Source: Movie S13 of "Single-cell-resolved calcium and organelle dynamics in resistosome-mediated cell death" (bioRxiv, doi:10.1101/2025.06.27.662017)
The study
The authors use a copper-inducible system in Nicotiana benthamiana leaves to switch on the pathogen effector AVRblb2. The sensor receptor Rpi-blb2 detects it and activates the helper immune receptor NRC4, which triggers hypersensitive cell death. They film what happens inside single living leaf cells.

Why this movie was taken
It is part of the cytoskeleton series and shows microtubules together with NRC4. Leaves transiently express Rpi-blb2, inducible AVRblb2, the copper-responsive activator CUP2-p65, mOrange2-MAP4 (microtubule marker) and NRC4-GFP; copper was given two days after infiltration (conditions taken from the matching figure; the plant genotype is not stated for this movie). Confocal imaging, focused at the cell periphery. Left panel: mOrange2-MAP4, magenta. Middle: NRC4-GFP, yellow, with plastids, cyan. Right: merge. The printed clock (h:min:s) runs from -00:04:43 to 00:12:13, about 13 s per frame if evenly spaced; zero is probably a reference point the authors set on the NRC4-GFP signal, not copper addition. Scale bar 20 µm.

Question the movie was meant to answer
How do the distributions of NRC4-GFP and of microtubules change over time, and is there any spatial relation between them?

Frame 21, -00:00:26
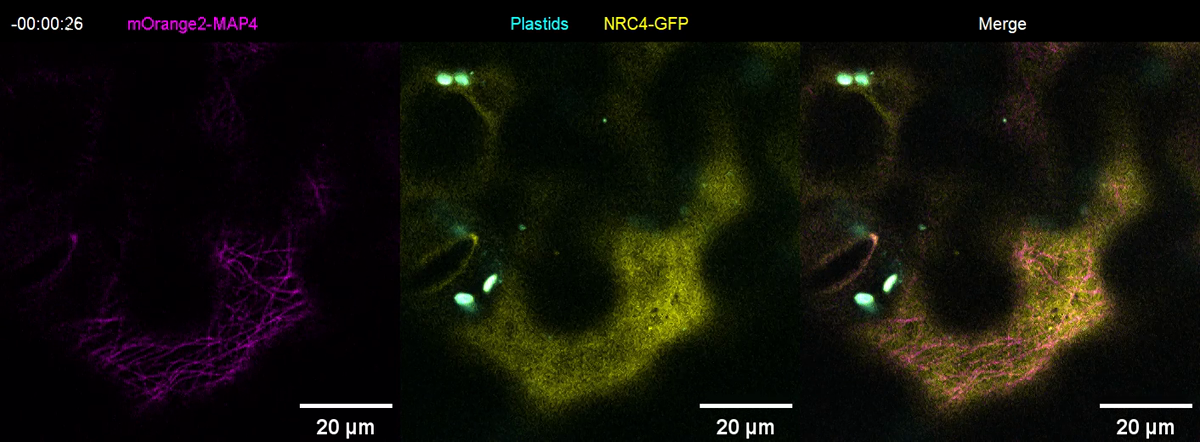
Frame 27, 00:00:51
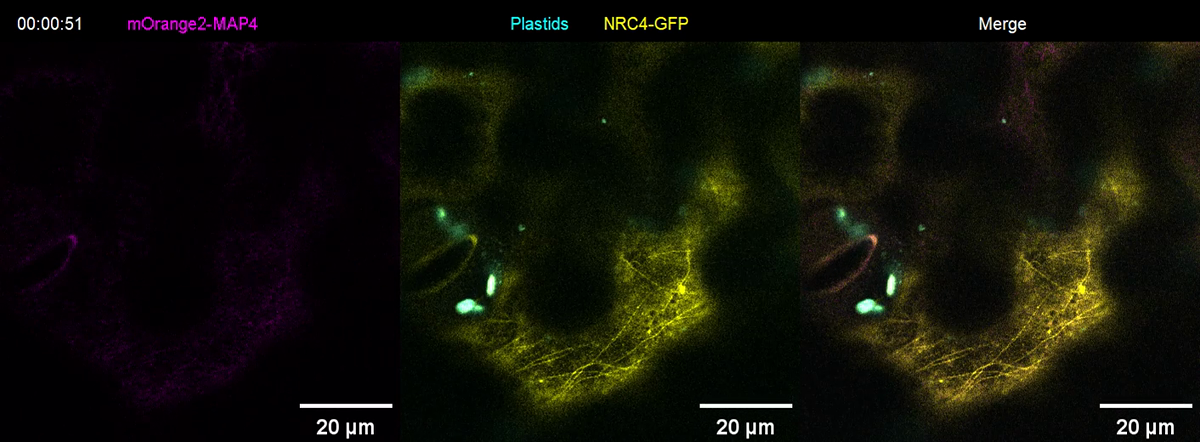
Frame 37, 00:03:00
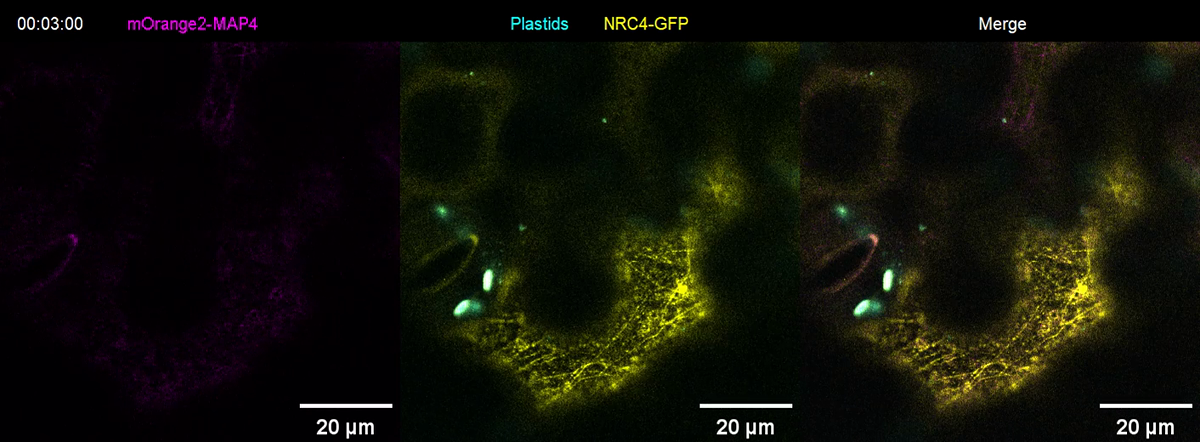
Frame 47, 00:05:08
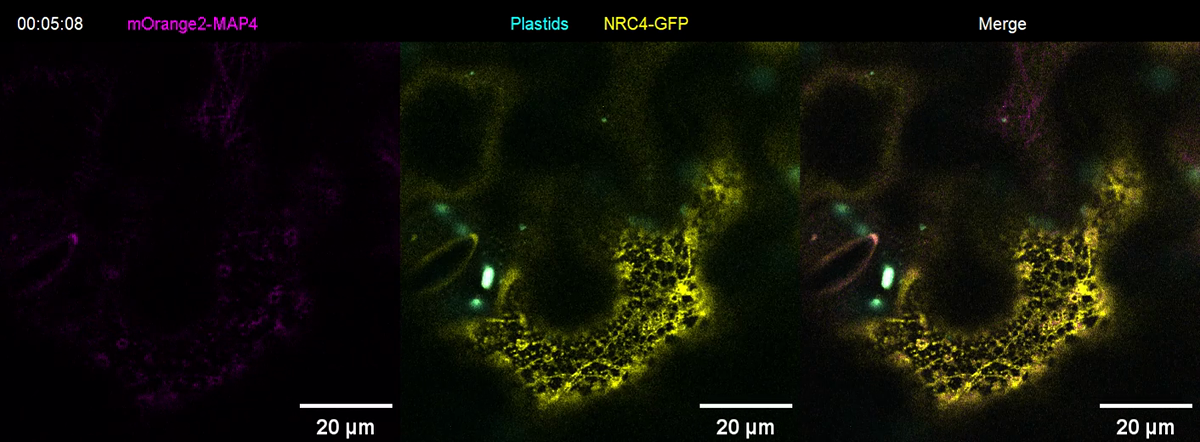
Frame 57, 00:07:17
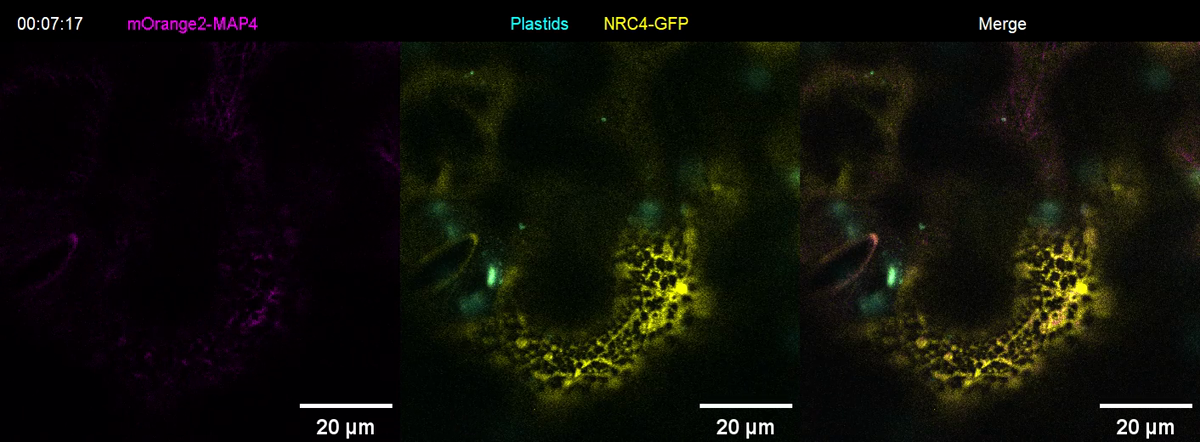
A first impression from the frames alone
An NRC4 node grows at a convergence of threads beside stalled organelles. Seen: parked gaps gather here before MAP4 falls. A small NRC4 spot at the outer bend is visible by frame 23 and enlarges into the brightest node by frames 27-28, where the outer-edge cable and other threads meet. MAP4 rims appear close by, and the node is the last feature to fade. Inference: this may be an organising site where filaments, arrested organelles and NRC4 come together, such as an ER-plasma membrane contact site, a microtubule junction or a condensate fed along threads. Trapped thick cytoplasm is a simpler alternative.

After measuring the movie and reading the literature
One bright immune-receptor clump grows in place
In one dying leaf cell the immune receptor NRC4 builds a very bright, unmoving clump just as the microtubules vanish; it looks like the receptor clusters the paper already describes, and nothing measured shows that it gathers threads or stalled organelles.

Limits first. This is one node in one cell. FRAP, depth, and soluble or membrane markers, which the claim needs, do not exist for it. The tests that could be run on the proposed organising role came out against it.

The node is real. As the microtubules disappear, NRC4, until then diffuse, condenses into threads and spots. At frames 19-22 nothing at this place stands out; at frame 23, the authors' time zero, it is the brightest local feature in the cell. It grows, saturates the display from about frame 27, and moves no more than 0.4 µm. Threads meet it by eye, and stalled dark gaps lie about 2 µm away, although another gap has no such node.

The proposed meaning is not supported. Trapped thick cytoplasm is unlikely: in Movie S4, 11 new NRC4 nodes reach 3.1-6.4 times their surround, while free mRFP reaches 0.9-1.9 and matches NRC4 in 0 of 11. The mild mRFP excess in 9 of 11 leaves room for some thickness effect. Draining of neighbours would leave a halo; none is seen. At collapse the node loses signal at least as fast as its surroundings, so being last to fade reflects starting brightness. Bright spots are not nearer microtubule branch points than other track positions at any of three thresholds, in this cell or in S12. In S7 only 1-3 of 12 puncta coincide with ARA7 endosomes; a slight excess nearby appears after onset (p 0.02-0.04), but not at onset (p 0.33).

The remaining question was whether puncta start on old microtubule tracks. The node is 1 px from one. In this cell 33 of 40 bright spots lie within 2 px of a track versus 18 expected, and 13 of 16 round spots versus 7 expected, but the result weakens at the loosest threshold (round spots p 0.11) and many spots are beads on threads. The second microtubule cell, S12, does not reproduce it in five of six tests, and its correlation with microtubules does not rise. That is 1 of 2 cells, so no general statement follows.

The paper already reports immobile NRC4 puncta with threads, treats large puncta as clusters of resistosomes, shows their separation from mRFP, and notes that threads arise where microtubules had been. The node is best read as a large example of that. Only its individual time course is additional. Seen: place, timing, growth, immobility. Inferred: that it is a resistosome cluster. Untested: what seeds it, membrane contact, depth and exchange.

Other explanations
1. Trapped thick cytoplasm or a strand (about 8%). For: small mRFP excess in 9 of 11 S4 nodes. Against: 0 of 11 S4 nodes have mRFP matching GFP; MAP4 not enriched at the main node. Not tested by z-stack.
2. Organising junction of threads (about 5%). For: threads reach it. Against: no excess of puncta at branch points in S13 at any of 3 thresholds (p 0.54, 0.91, 0.98), and S12 puncta are if anything farther from branches than track positions (p 0.86-0.999).
3. Fed along threads by draining neighbours (about 3%). Against: ring-to-cell ratio 1.36-1.50 in frames 22-35, no halo; only about 2% of cell signal is in the node. Flow along threads cannot be seen at 13 s per frame.
4. Seeded by stalled endosomes or other organelles (about 4%). For: gaps 2 µm away; in S7 12 puncta are somewhat nearer ARA7 spots than chance after onset (p 0.02-0.04). Against: not at onset (p 0.33), and only 1-3 of 12 coincide within 2 px. The gaps in S13 are unidentified.
5. ER-plasma membrane contact site. Cannot be tested for this node; no contact-site marker in the movies opened.

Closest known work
Nearest: the source preprint (opened). Same: NRC4 puncta, threads, immobility, growth as clusters, separation from mRFP, threads along former microtubules. Differs: this node is not described; what is left as new is only its individual time course.
PMC9975940 (opened, passages): activated NRC2 in membrane-associated puncta spread uniformly over the plasma membrane; no threads or microtubules in the passages read.
PMC10410763 (opened, passages): activated NRG1.1 puncta at the plasma membrane, and cites NRC4 puncta (Duggan 2021, not found by search).
PMC10636019 (abstract only): animal ASC puncta made of branched filaments with vesicles; analogy only.

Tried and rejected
- Puncta on tracks, all thresholds. S13, all 40 spots: p 0.041, 0.003, <0.001; 16 round spots alone: 0.11, 0.017, 0.027. Significance depends on threshold, and many spots are beads on threads, which the paper already says follow microtubules.
- Same test in S12, two time windows by three thresholds, all 40 spots: p 0.33, 0.063, 0.19 and 0.044, 0.063, 0.19; round spots: p 0.08-0.61. Not reproduced.
- Pattern correlation: S13 rises from 0.18-0.21 to 0.36-0.38 after MAP4 has gone (displaced copies 0.00 +/- 0.05); S12 is 0.31 before and 0.09-0.27 after, so no rise.
- Bleed-through in S13: rejected, since the correlation rises as MAP4 disappears. Channel misalignment: best match at 0-1 px.
- Crossing preference, local depletion, slower fading: not found. At the strict threshold the node is 10.9 px from a branch, at looser ones 2.7-3.5 px.
- Blob ranking in a check included guard-cell plastids and was redone with a cell mask.

